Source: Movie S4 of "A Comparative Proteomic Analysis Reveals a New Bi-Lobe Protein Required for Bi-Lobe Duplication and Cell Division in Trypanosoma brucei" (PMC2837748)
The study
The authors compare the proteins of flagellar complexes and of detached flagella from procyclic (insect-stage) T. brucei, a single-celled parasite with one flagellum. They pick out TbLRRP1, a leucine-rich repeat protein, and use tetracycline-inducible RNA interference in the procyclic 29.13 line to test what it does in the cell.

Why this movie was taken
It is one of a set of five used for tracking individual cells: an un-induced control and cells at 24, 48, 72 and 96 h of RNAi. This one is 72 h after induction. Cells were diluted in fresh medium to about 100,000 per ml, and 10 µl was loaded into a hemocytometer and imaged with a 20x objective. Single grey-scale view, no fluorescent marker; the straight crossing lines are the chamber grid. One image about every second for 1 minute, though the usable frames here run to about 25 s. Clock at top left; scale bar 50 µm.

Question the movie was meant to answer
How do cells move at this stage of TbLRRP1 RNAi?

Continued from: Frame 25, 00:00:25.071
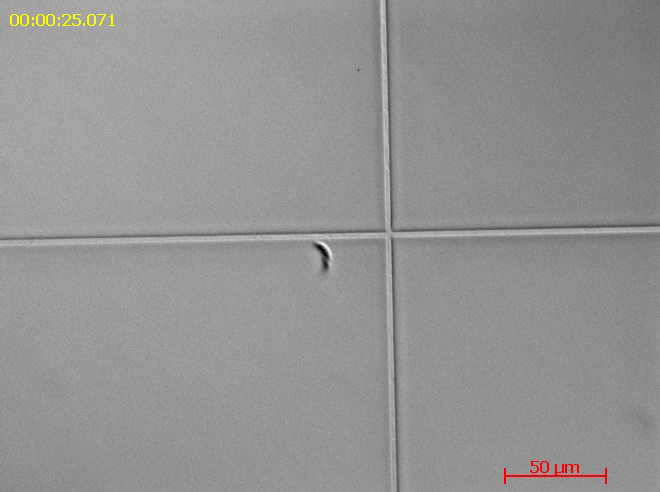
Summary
A procyclic trypanosome swims when dynein bends its attached flagellum and the waves deform the whole body. In normal cells, tip-to-base waves mostly pull the cell tip-first, and other beat patterns reorient it. Here, 72 h into TbLRRP1 RNAi, one cell alternated between these outcomes. From 0 to 4.3 s it bent and turned almost in place. By 6.4 s it was travelling, at nearly 6 µm/s at first and then 3-4 µm/s until 10.5 s. It stalled at 11.5-12.6 s, folded and turned by 14.6 s, then made a second run that reached 6-7 µm/s by 16.7-18.8 s. It stopped at 19.8 s, reshaped slowly until 22.0 s, and turned through 25.1 s. It ended about 37 µm from its start, a net 1.5 µm/s, after a path of roughly 80 µm. The flagellum, its waves and the protein level were not resolved, so a working, attached axoneme is inferred from body bending and travel.

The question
The movie answers this partly. This cell moves intermittently: two runs totalling about 10 s (4.3-10.5 and 14.6-18.8 s) are separated by stalls (11.5-12.6 and 19.8-22.0 s) and turns (3.3-4.3, 12.6-14.6 and 22.0-25.1 s). Later images, to 59 s, show the same alternation. Propulsion persists, probably tip-first, but it is poorly sustained.

In the un-induced movie, the cell that can be followed went 84 µm in 24 s (3.4 µm/s) without a clear turn. Its net distance was 96% of its path, against 45% here. Its step speeds, 1-6 µm/s, overlap those of the 72 h cell, so the visible difference is in direction-keeping more than in thrust. A second control cell moved the same way at a similar speed, so shared flow may have helped. One 96 h cell moved slowly but fairly straight (2 µm/s, 91%), so the movies show no simple progression. Normal trypanosome cultures also mix tumbling, intermittent and persistent swimmers of similar speed (PMC3116898). A TbLRRP1 effect on persistence is therefore possible, but it needs many cells per time point.

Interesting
1. Run, stall and turn occurred in that order twice (4.3-14.6 and 14.6-25.1 s). Normal cells also pause before a tumble that starts with a switch to base-to-tip beating (PMC9536576), so the stalls here might mark such switches. Confidence is low with two cycles. High-speed imaging at 100 frames per second or more, in control and induced cells, would show wave direction and whether switches are more frequent.

2. Visible length varied between about 16 and 22 µm, and the shortest forms came in turns (4.3, 13.6-14.6 and 24.0 s). Folding by the flagellum is probable, with tilt contributing. Confidence is moderate that the shortening is temporary, low on how much is folding. Three-dimensional or holographic imaging would separate the two; a flagellum or attachment-zone marker would show whether attachment is complete, which could affect folding.

3. One end often moved little while the other swept, but the quiet end changed (thick end at 3.3 s, formerly fine end at 25.1 s). This could be transient glass contact or an uneven beat; in tumbling normal procyclics the proximal flagellum often holds still while the distal part beats (PMC6737910). Confidence is low. Tracking cells away from surfaces, with a polarity marker such as a stained kinetoplast, would test it.

